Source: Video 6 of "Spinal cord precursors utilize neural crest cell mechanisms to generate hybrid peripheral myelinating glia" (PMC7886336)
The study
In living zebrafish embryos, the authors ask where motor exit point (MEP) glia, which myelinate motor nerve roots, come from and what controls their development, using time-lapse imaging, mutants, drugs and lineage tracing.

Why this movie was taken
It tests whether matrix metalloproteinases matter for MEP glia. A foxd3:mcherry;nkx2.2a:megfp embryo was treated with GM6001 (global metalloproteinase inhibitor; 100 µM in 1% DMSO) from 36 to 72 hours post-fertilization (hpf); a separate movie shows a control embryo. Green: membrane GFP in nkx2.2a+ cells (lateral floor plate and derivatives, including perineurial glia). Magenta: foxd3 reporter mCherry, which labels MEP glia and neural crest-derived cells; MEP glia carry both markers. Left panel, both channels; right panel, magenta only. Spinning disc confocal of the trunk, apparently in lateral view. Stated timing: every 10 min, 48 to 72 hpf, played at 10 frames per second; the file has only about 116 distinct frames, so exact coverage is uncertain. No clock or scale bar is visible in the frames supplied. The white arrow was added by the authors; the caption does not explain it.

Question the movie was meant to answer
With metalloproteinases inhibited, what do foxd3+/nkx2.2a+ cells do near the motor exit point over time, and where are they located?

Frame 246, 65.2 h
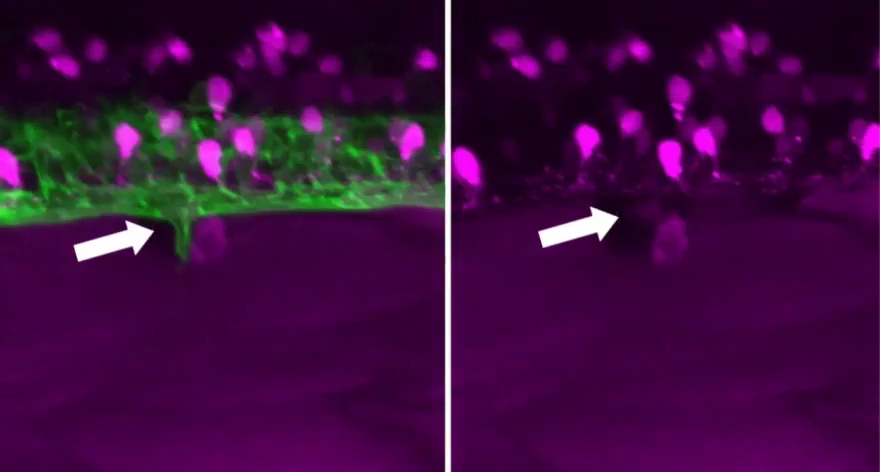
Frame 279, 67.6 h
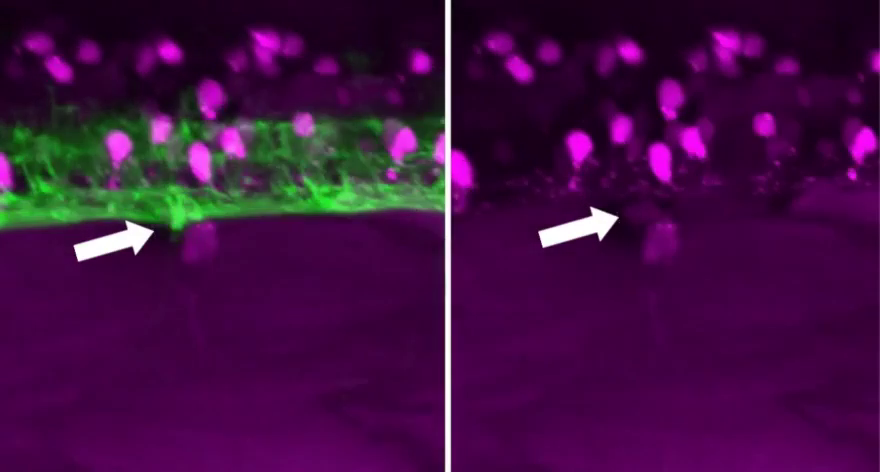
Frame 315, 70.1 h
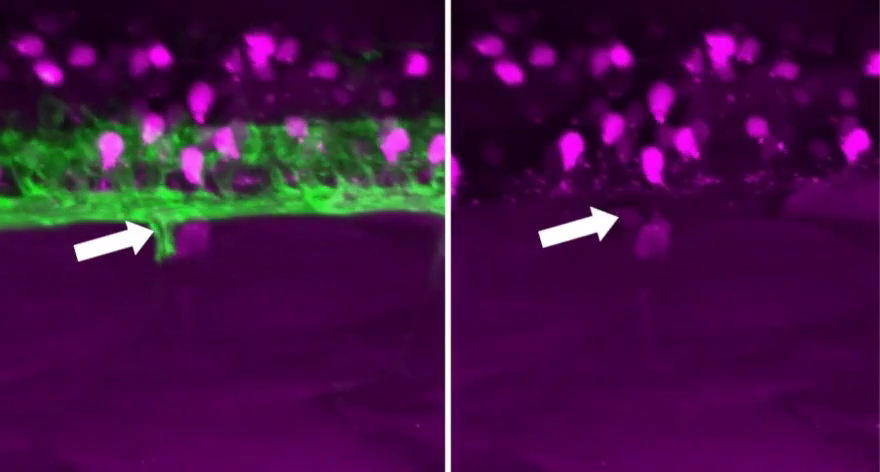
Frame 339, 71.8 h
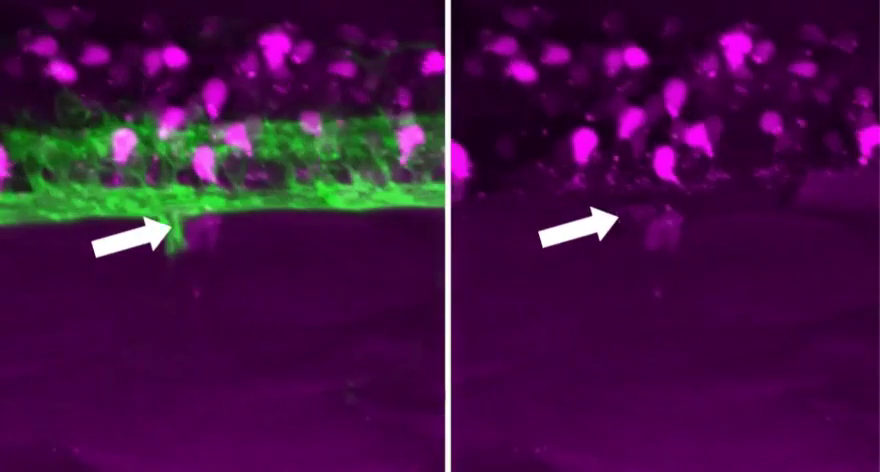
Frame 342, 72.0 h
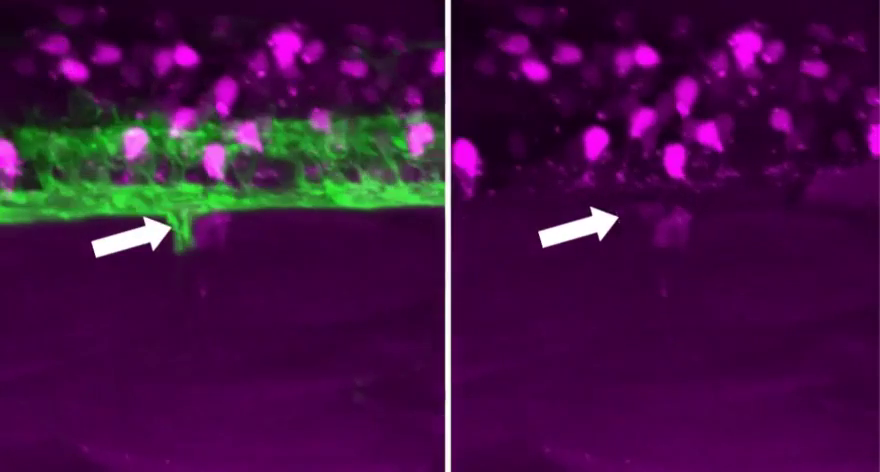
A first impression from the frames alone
The stall at the cord edge may be a late but normal-length stop, not a block. Seen: the dim foxd3+ cell reaches the edge at about 64.4 h and the movie ends at 72.0 h, so the observed stall is about 7.6 h. The notes record that double-positive cells in the control embryo already straddle the exit point at 48 h, and one leaves between about 55 and 57 h, a wait of at least 7-9 h. Inference: the treated cell has not waited longer at the boundary than the control cell did. The clearest difference in this movie may be late arrival, which points to a step inside the cord such as specification, detachment or polarisation, rather than failure to cut through the boundary.

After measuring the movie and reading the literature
Drug-treated glia arrive late; block not shown
In the one filmed zebrafish cell exposed to a metalloproteinase inhibitor, a glial cell reached the spinal cord exit about 13-16 hours into the movie and stayed there at least 6-8 hours until filming stopped; one untreated cell waited about as long, and another waited 4-7 hours, so this movie alone cannot tell a blocked exit from a long pause.

What cannot be tested comes first. One treated cell was filmed, its wait is cut off by the end of the movie, and only one untreated crossing is complete. Whether the drug lengthens the wait at the edge is therefore undecided, and the cause is untested.

Motor exit point glia leave the floor plate, reach the cord edge and squeeze out along the motor root. The source paper concludes that metalloproteinase inhibition stalls them at that edge. The first reader noted that the stall in Video 6 is no longer than the wait in a control.

In the treated embryo a faint red body appears at the exit at frame 231, with no jump in frame difference. It stays at the edge to the end: about 37 intervals, at least 6.2 h at the stated 10 min or 7.8 h if the file spans 24 h.

Two of four untreated movies opened also show a wait of hours. In Video 5 double-positive material straddles the exit for at least 36-38 images at the same stated interval, although part of it is already outside, so the states are not identical. Video 7 shows a whole crossing: the nucleus stays at the edge about 28 intervals and then slides out. That is 7.0 h at the stated interval, but 4.3 h if the images fill the stated span. On the second clock the treated cell waited longer, which goes against the reader.

Arrival is late in the treated cell, at 60.7-64 hpf, but untreated Video 7 arrives at about 56-60 hpf, so the difference is between 1 and 8 h and may be variation.

The paper's counts show a lasting defect: controls are 90.61% out at 55 hpf and 100% at 72, against 8.58% and 31.78% with the drug, and the treated fraction in the cord hardly falls. 'Not a block' therefore cannot be extended from this cell to treated cells in general.

Where treated cells are held is less settled than the text implies. Figure 4A shows one still inside the cord at 72 hpf, and the text places stalled cells beside the midline. This favours a step inside the cord for at least some cells. Edge and interior were not counted separately, and exits without a detectable cell leave late specification open.

The nearest paper opened is the source itself, which asks whether exit is delayed. What remains new is the timing of single cells at the edge, which I did not find reported there or in the searches. Imaging beyond 72 hpf with edge and interior scored separately would decide it.

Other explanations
1. Block at the boundary, as the authors say (about 25% as the sole cause; may coexist with the first reading). For: controls 90.61% out by 55 hpf, treated 31.78% by 72 hpf; on the span clock the treated wait exceeds the only complete untreated wait; in Video 7 a faint process runs down the nerve during the pause, and none like it was recognised in red in Video 6, though the file is poor. Against: Video 5 waits at least 36-38 images against about 37; some treated cells are held inside the cord.
2. Ordinary variation in arrival (about 15%). For: untreated Video 7 arrives at about 56-60 hpf, 1 h earlier on stated intervals and 8 h earlier on span clocks; Smith 2014 reports exits from 48 to 72 hpf. Against: 90.61% of controls are out by 55 hpf.
3. Late specification or reporter onset, or general drug delay (not excluded). For: no cell detected at 38.4% of treated exits at 55 hpf and 21.57% at 72 hpf. Against in this cell: a faint body is already marked in the cord at frame 93.
4. Wrong cell or focus shift (under 5%): onset without a frame jump and persistence to the end. Red and green overlap in this file does not prove double labelling.

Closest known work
Nearest paper opened: the source, PMC7886336. Same: drug, reduced and delayed exit, cells held in the cord, midline position. Left as new: only the arrival and edge-dwell timing of 1 treated cell beside 2 untreated ones. PMC4181976 (Smith 2014, passages opened): untreated cells migrate ventrally and pinch through the exit between 48 and 72 hpf; no inhibitor, no edge dwell in the passages read. PMC3788140 (Mmp17b, abstract only, not opened): MMP inhibition or mmp17b loss disturbs neural crest migration; different cells. PMC10562931 (opened by keyword: no match). PMC2577655 (opened by keyword: references only).

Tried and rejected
First version of this report said the treated stop never exceeds the untreated range: withdrawn, because on the span clock it exceeds Video 7 (at least 7.8 h against 4.3 h). Edge minus left-reference contrast was dropped after image 90, when the arrow enters the reference. A free peak search locked on to arrow or DRG and was replaced by a windowed profile. A first script crashed on its frame count. The green spike was rejected as a crossing marker. Videos 1 and 3 were rejected as dwell controls (cell outside at the start). Videos 2 and 4 were not opened.

